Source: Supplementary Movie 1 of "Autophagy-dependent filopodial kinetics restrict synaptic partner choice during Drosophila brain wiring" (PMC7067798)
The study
The authors remove or raise autophagy, a cell degradation pathway, in Drosophila photoreceptor neurons and ask how this bears on axon filopodia, synapse formation and partner choice. Intact pupal brains are kept in culture and imaged live by two-photon microscopy.

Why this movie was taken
It follows the presynaptic marker over time in living tissue, to complement counts from fixed brains. It shows axon terminals of R7 photoreceptors at about 70% of pupal development (P+70%). Green is Brp-short-GFP (BrpD3-GFP on the title card), a marker of presynaptic active zones; CD4-tdTomato (magenta) labels the axon membrane, and some frames show green only. Labelled groups, left to right: control, atg7 mutant, atg6 mutant. Both genes are essential for autophagy; only the photoreceptor clones are mutant, in otherwise wild-type brains. One image every 15 min; the printed clock, apparently h:min:s, reads 4:45:00 at the end. Scale bar 3 µm. The file opens with title cards.

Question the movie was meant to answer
Where are the Brp-GFP puncta along R7 axons in each genotype, and how do they behave over several hours?

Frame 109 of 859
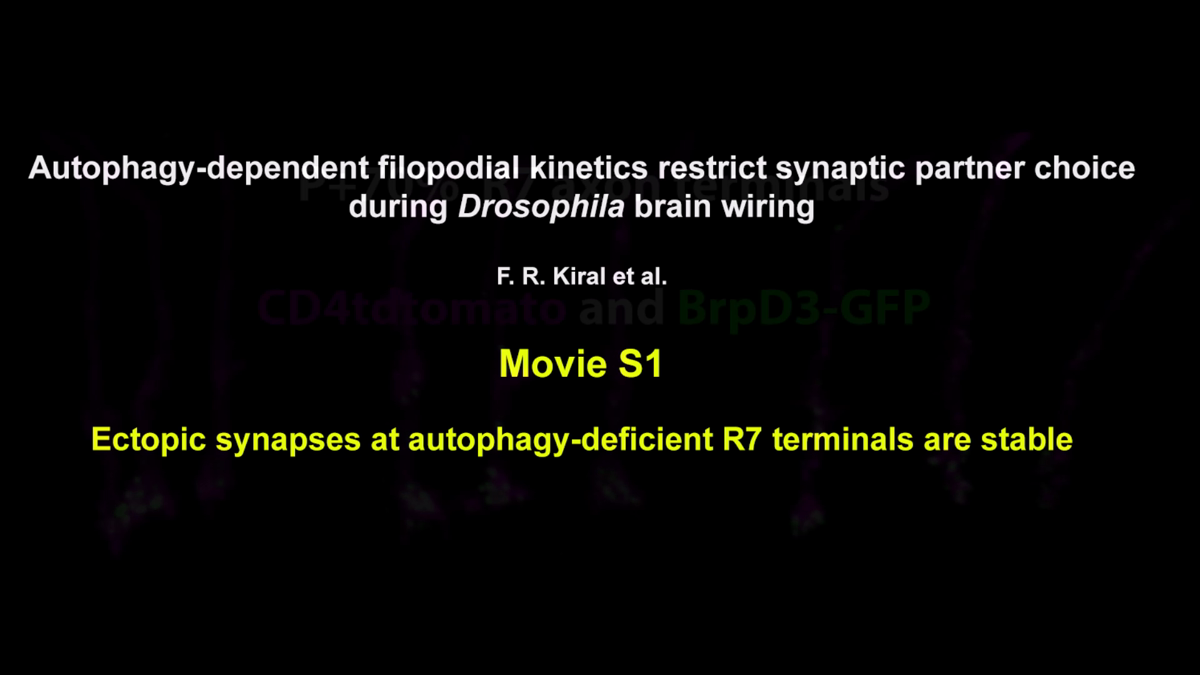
R7 photoreceptor axons run from the eye into the medulla of the optic lobe and, at about 70% of pupal development, are building synapses there. In other work, their terminals extend short-lived filopodia, a few of which stabilise as bulbous tips that sample partners and precede synapse formation. Dm8 amacrine neurons are a major normal target. Bruchpilot (Brp) is a scaffold protein of the active zone, where vesicles release transmitter. Brp-short-GFP joins sites containing endogenous Brp, so a punctum reports presynaptic assembly but does not prove that a partner is connected.

Autophagy engulfs cytoplasm and delivers it to lysosomes. Atg6 helps start the autophagosome membrane and Atg7 is needed to attach Atg8 to it, so a phenotype shared by both mutants would point to autophagy itself. Because only the photoreceptors are mutant, any change should originate in them. The test is whether losing autophagy alters where active zones sit and how long they last.

The axons are only just visible beneath the fading title card, as thin shafts with Brp signal mostly near their ends and some apparently higher up. They are too faint to compare genotypes, and the card's claim of stable ectopic synapses still has to be checked over time.

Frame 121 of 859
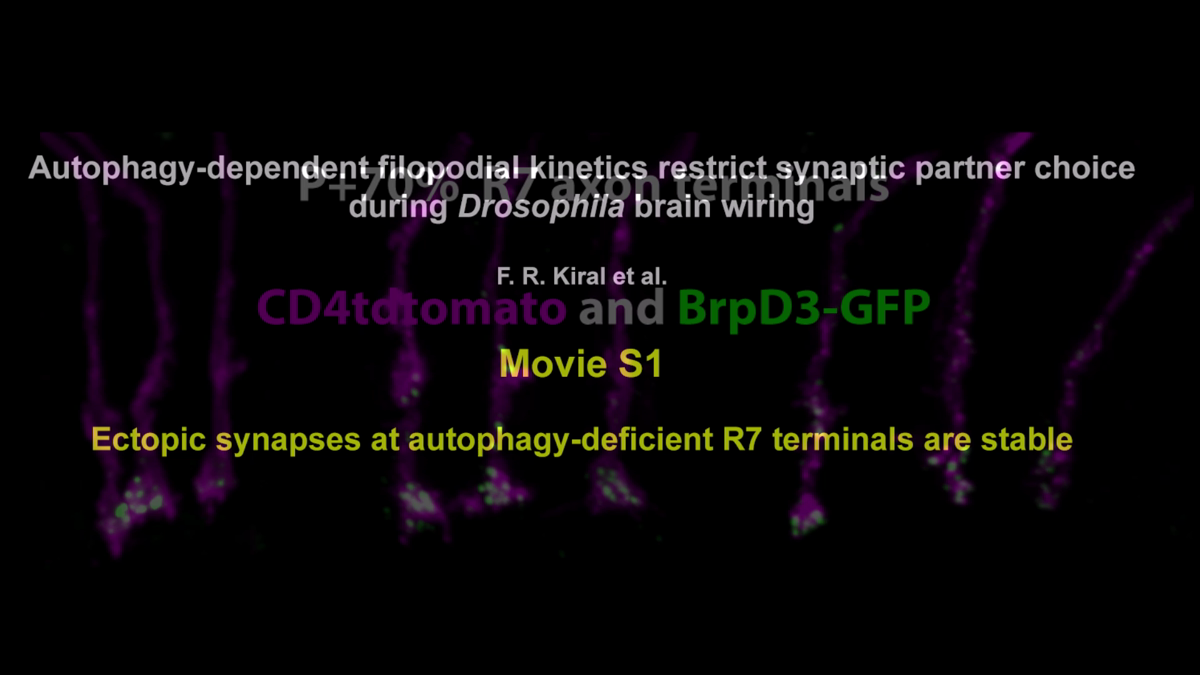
The axons are unchanged over this interval: the rising CD4-tdTomato and Brp signal is the fade-in, not Brp recruitment. The first arrangement of active zones can now be read, though the text still hides parts of the shafts.

In the control group, R7 axons keep Brp puncta almost entirely in their swollen terminals, leaving the shafts largely bare. The atg7 axons also load their terminals, but one carries puncta in a swelling partway up its shaft and its neighbour has a few just above the ending. The atg6 axons show puncta at several shaft levels, including one near the top of the first axon.

Those shaft sites pass through medulla layers above the normal terminal, so active zones there could probably meet inappropriate partners. Some puncta might instead be Brp cargo in transit, which should move or vanish between time points, whereas assembled active zones should stay put. With three axons per genotype, this is suggestive only.

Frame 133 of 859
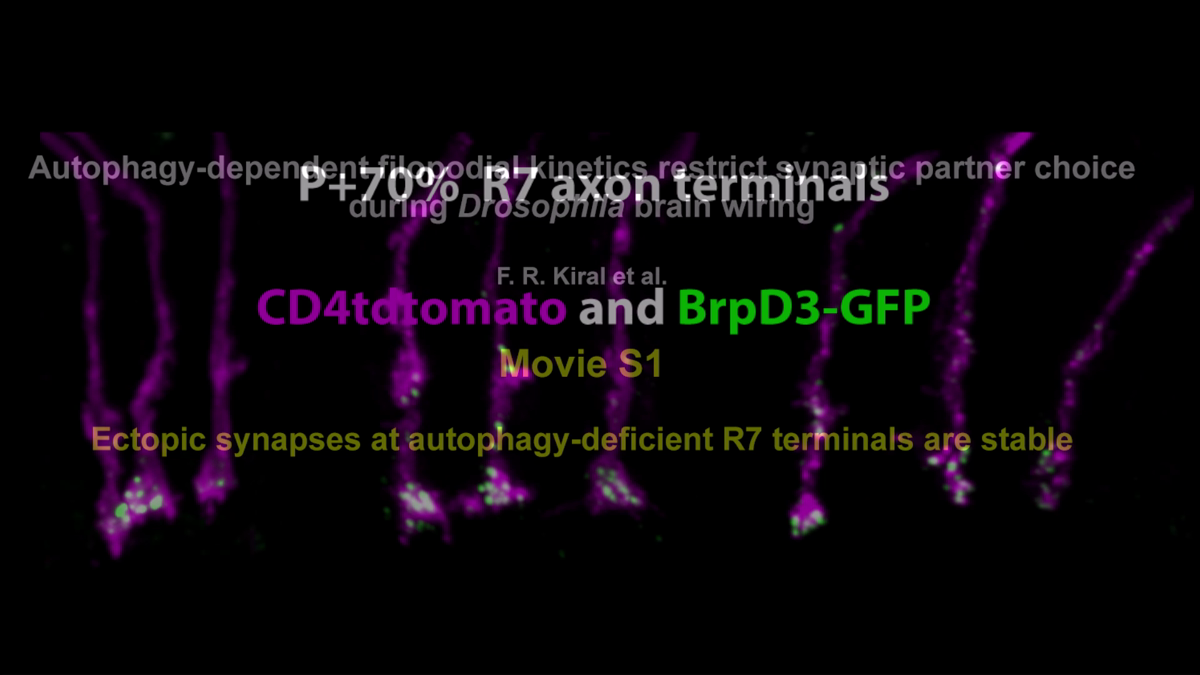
The axons have not changed: this is still the opening time point fading in, so nothing can yet be said about how long any punctum lasts. The stronger signal does sharpen the starting map.

The second atg7 axon carries Brp about midway up its shaft, beside a small sideways bulge of membrane, as well as just above its ending; the earlier note caught only the lower site. The third atg7 shaft carries only faint Brp spots, far weaker than its neighbours' puncta, so ectopic Brp varies even between mutant axons. One control axon also has a short side bulge on its shaft, but without obvious Brp. A membrane protrusion alone therefore does not imply an active zone.

Perhaps mutant shaft protrusions persist long enough to accumulate Brp because they are not being cleared by autophagy. That is a guess, since this single time point shows neither protrusion lifetime nor autophagosomes.

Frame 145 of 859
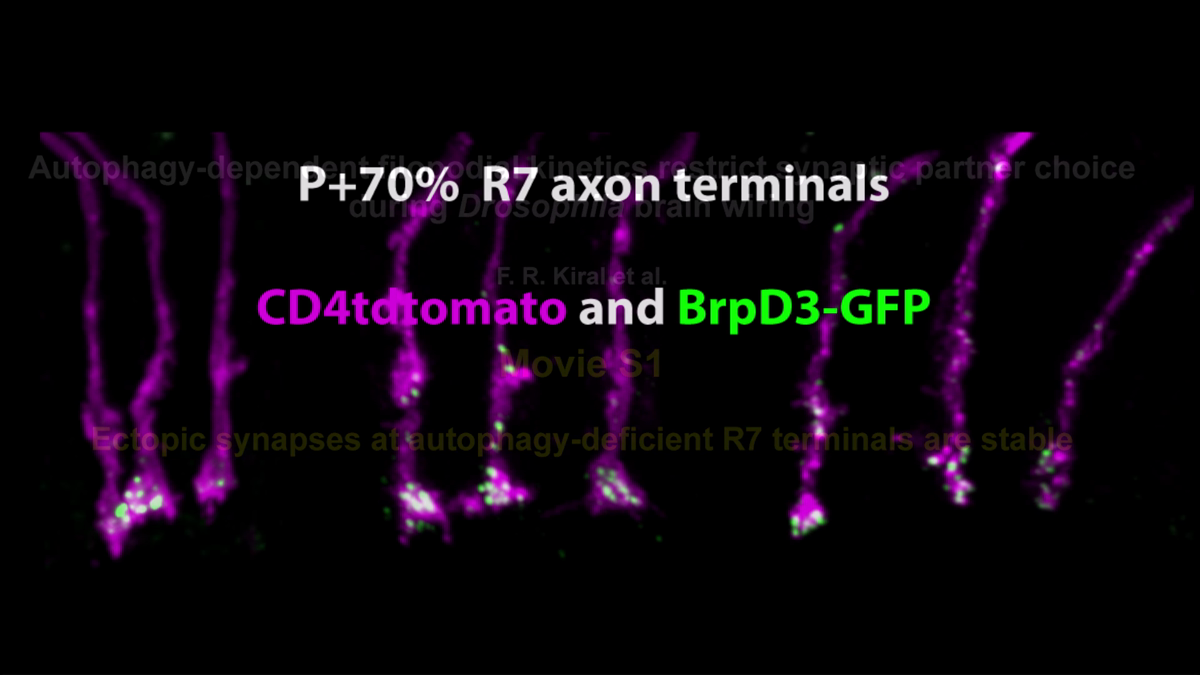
The R7 axons show no change over this interval. This is still the first time point, and the brightening is again the display fading in, so stability remains untested.

The clearer view does refine where Brp sits in the second atg7 axon. Its mid-shaft puncta lie along the shaft and at the base of the side bulge, while the outer part of the bulge is rich in CD4-tdTomato membrane but has little visible Brp. In other work on photoreceptors, autophagosomes form at filopodial tips and take up the presynaptic seeding factors Liprin-α and Syd-1 but not Brp (PMC10472837). The ectopic sites could reflect such seeding at the wrong level, with a protrusion finding a partner and the scaffold then assembling in the shaft beside it. That is a guess from one axon.

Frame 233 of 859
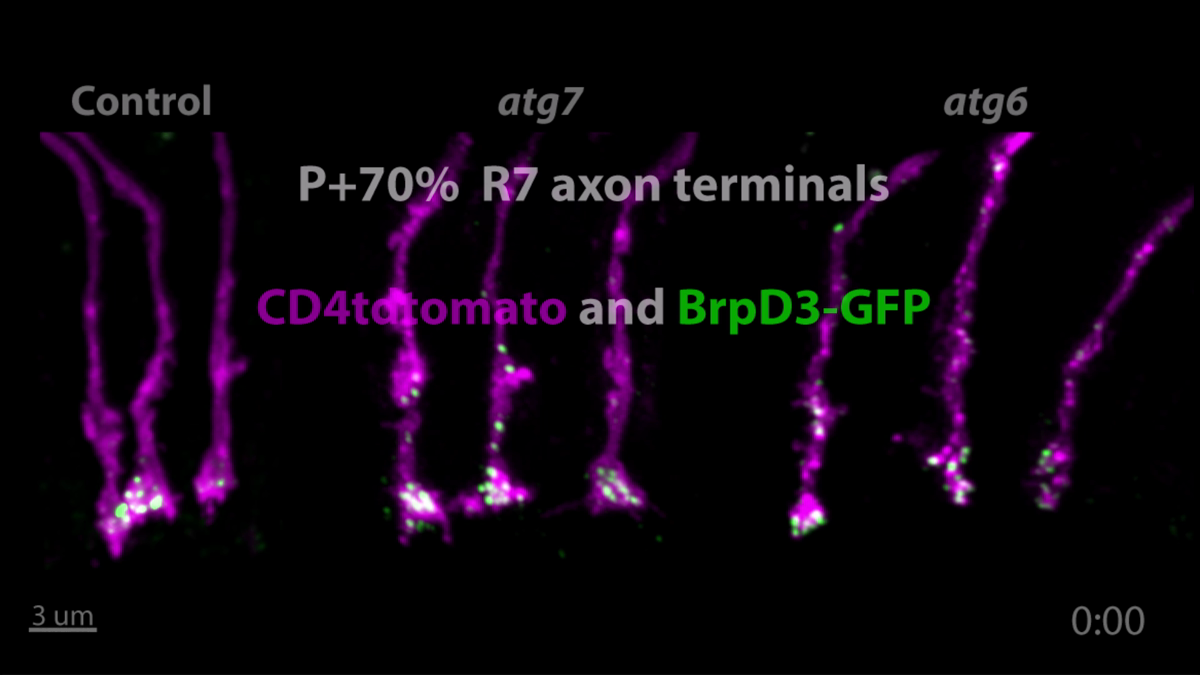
The R7 axons have not changed: the clock now reads 0:00, so everything described so far is one baseline time point, and the labels confirm the three genotypes.

With the older title text gone, the first atg6 axon shows two kinds of ectopic Brp. Partway down its shaft, several puncta cluster where short membrane spikes project sideways, which fits the guess that persistent protrusions help place active zones at the wrong level. Near the top, a lone bright punctum sits on a smooth stretch with no visible protrusion. It could be Brp cargo in transit, or a site whose protrusion has already retracted. The third atg7 shaft has membrane swellings with only faint Brp, so swelling alone is also not enough.

Sampling every 15 minutes can test whether these puncta persist for hours, but would miss many filopodia, which in other work often last only minutes.

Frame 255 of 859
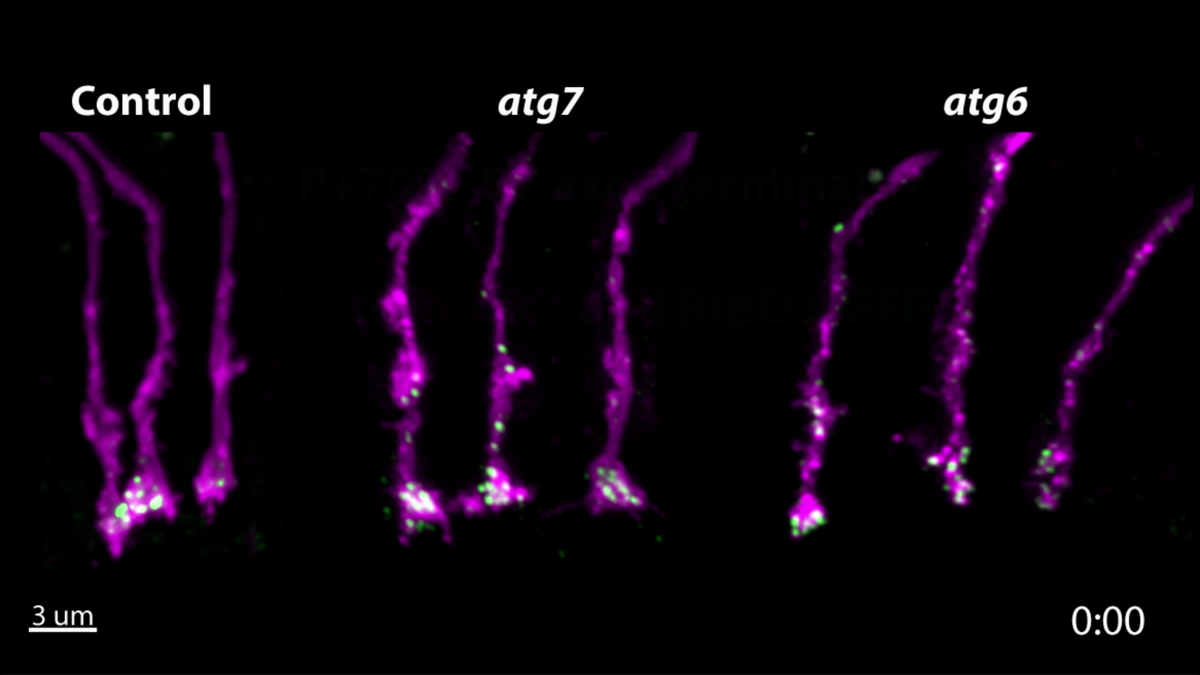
The R7 axons have not changed: the clock still reads 0:00, so this is the same baseline, now with the shafts fully uncovered.

All three control axons confine obvious Brp to their terminals, with long bare shafts above. The second atg7 axon carries a small Brp spot higher than the side-bulge sites already noted, so its puncta are strung along the lower half of the shaft rather than gathered at one protrusion. The second and third atg6 axons also have small Brp specks along their shafts. A scattered pattern like this could mean many separate assembly sites, or Brp cargo in transit; only the coming time points can separate them.

A few Brp-GFP specks lie off the labelled axons, including one beside the upper part of the first atg6 axon. Faint single spots are therefore weak evidence, and the repeated, brighter clusters are the ones to follow.

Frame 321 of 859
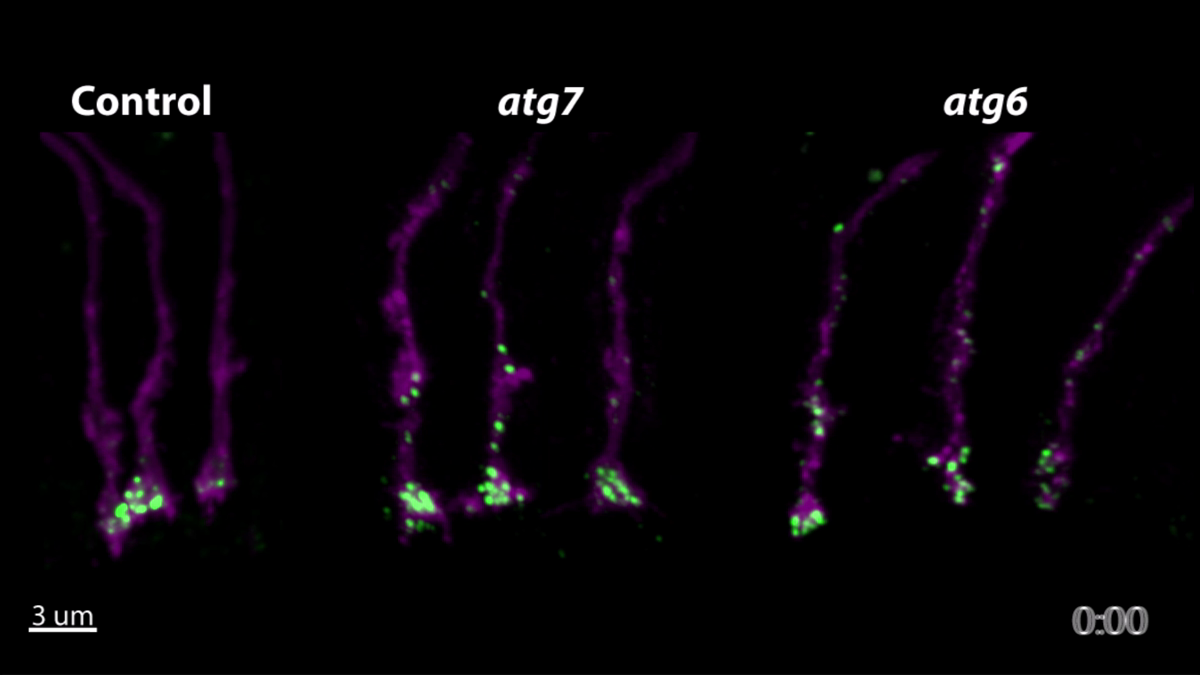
The R7 axons are still at the baseline time point, and the falling CD4-tdTomato is a fade toward the Brp-only view, not membrane loss. With less membrane signal over them, weaker Brp puncta emerge on the mutant shafts, while the control shafts show at most a faint diffuse signal just above their terminals. The contrast therefore does not come from membrane signal hiding control puncta.

The third atg7 axon carries small spots at several heights, the first two atg7 axons have weak puncta far up near the top of the imaged shaft, and the second atg6 axon has them from its lower shaft to near the top. Ectopic Brp thus appears in all six mutant axons to differing degrees, which fits a shared loss of autophagy rather than a gene-specific effect. In the first atg7 axon, the lower shaft swelling holds about three distinct puncta but the upper swelling almost none, so Brp collects at particular sites rather than filling every enlargement. The mutant terminals remain well loaded, so shaft Brp is probably added rather than diverted.

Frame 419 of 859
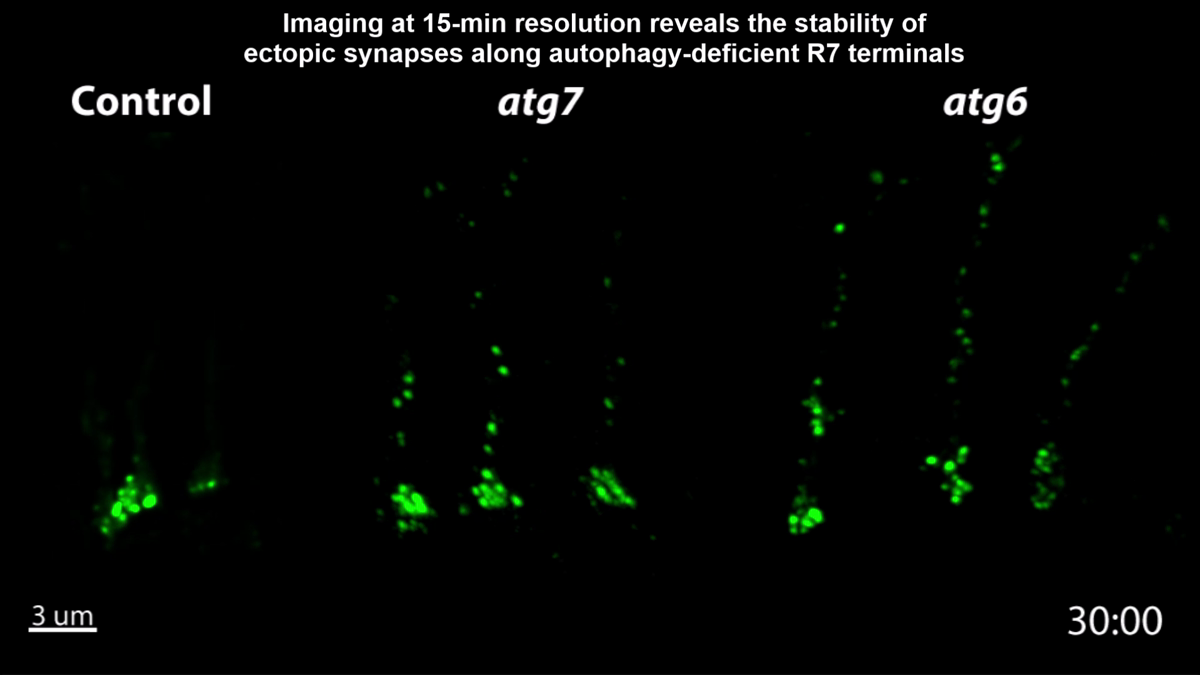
R7 axons lacking autophagy hold most of their ectopic Brp puncta in place over the first 30 minutes of real time, as anchored active-zone scaffolds should. The three puncta in the lower swelling of the first atg7 axon and the string along its neighbour keep their spacing, and their slight sideways shift is shared with the terminals, so it is probably tissue drift. The shaft cluster in the first atg6 axon also persists. Its lone punctum higher up stays put too, which weakens my transit-cargo idea: in other neurons motor-driven cargo covers micrometres within seconds to minutes, although stalled cargo remains possible.

Turnover is not zero. On the second atg6 axon, a mid-shaft spot barely detectable at 0:00 becomes a distinct punctum by 0:30, while its neighbours brighten far less. It may be a new scaffold, although a fainter spot just above it emerges at the same time, so a small depth shift of that stretch is possible. The bright spot near the top of the same axon resolves as a pair by 15 minutes, perhaps a new site or a previously merged neighbour. Control axons gain no obvious shaft puncta, only a faint diffuse signal, while their terminals remain loaded. CD4-tdTomato is not shown, so protrusions cannot be followed.

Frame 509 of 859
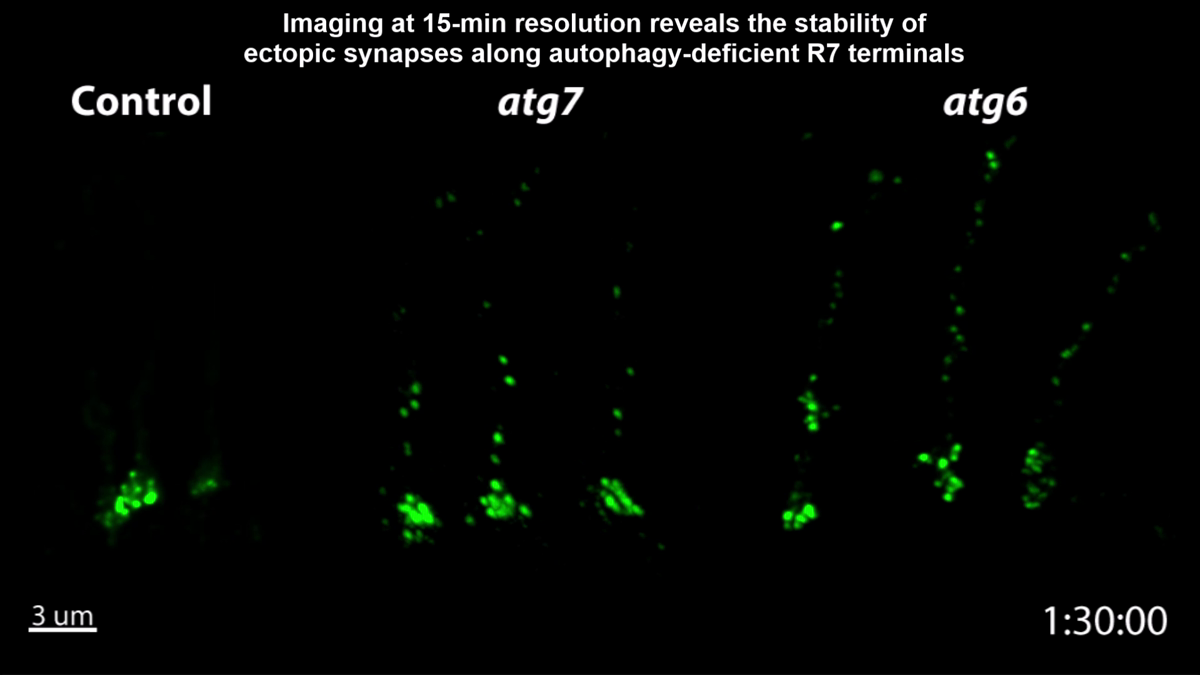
The mutant R7 axons keep their ectopic active-zone scaffolds in place for another hour, so most of these sites have now lasted at least 90 minutes. The triplet low on the first atg7 shaft, the string along its neighbour and the clustered sites on the first atg6 shaft keep their spacing. Shaft and terminal puncta shift together within each group, as expected of tissue drift. Cargo stalled at this many positions, for this long, is now an unlikely explanation. Immobility alone does not exclude Brp aggregates, though: in fly nerves lacking the kinase SRPK79D, Brp gathers in axonal agglomerates away from synapses (PMC2759580).

Puncta in the terminals hold their arrangement equally well. Ectopic Brp thus behaves like normally placed Brp, and losing autophagy changes where scaffolds persist more obviously than how long an established one lasts. Perhaps autophagy normally acts earlier, on the protrusions that choose partners.

On the second atg6 axon, the pair near the top remains double and the mid-shaft spot that emerged by 0:30 remains too, so neither change was a flicker. Some weak upper spots dim, as do the control terminals, but bleaching or focus could explain that as well as Brp loss. Control shafts still gain no clear puncta.

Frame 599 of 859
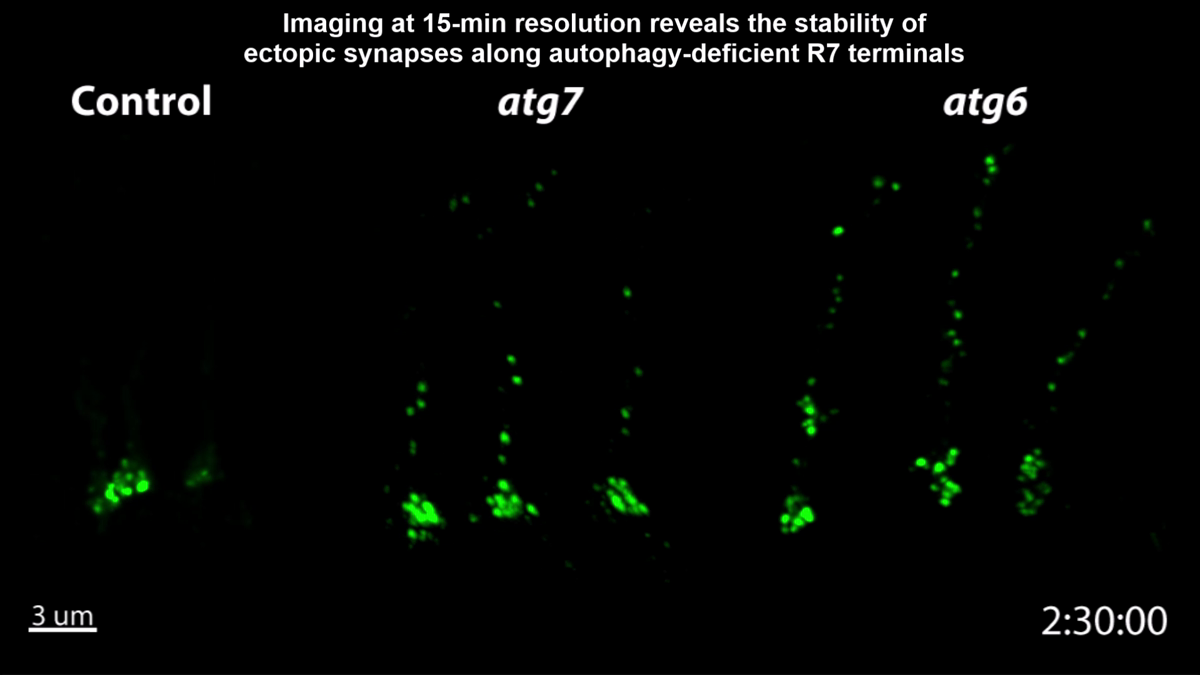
R7 axons lacking autophagy keep their well-established ectopic scaffolds for a further hour, so most sites have now lasted at least 2.5 hours. The triplet on the first atg7 axon, the string along its neighbour, and the clustered and lone sites on the first atg6 axon all hold their relative positions. The doubled site near the top of the second atg6 axon also remains.

Weak sites are less constant, and they change in both directions. The upper spot on the third atg7 shaft has roughly doubled in brightness since the first hour, and those lower on that shaft have also gained, while its terminal hardly changes. These scaffolds may be recruiting more Brp, or the shaft may be tilting into focus, which would brighten its sites together. Meanwhile a faint pair above the triplet on the first atg7 axon dims until it is almost undetectable, while the triplet below stays visible. Uniform bleaching alone would not explain opposite trends. Small assemblies holding little Brp may dissolve more readily than large ones, although slight defocus could look the same. Loss of that pair, if real, would suggest that scaffold disassembly does not require autophagy.

Control axons gain no distinct shaft puncta, while their terminal Brp persists, so the difference in placement holds.

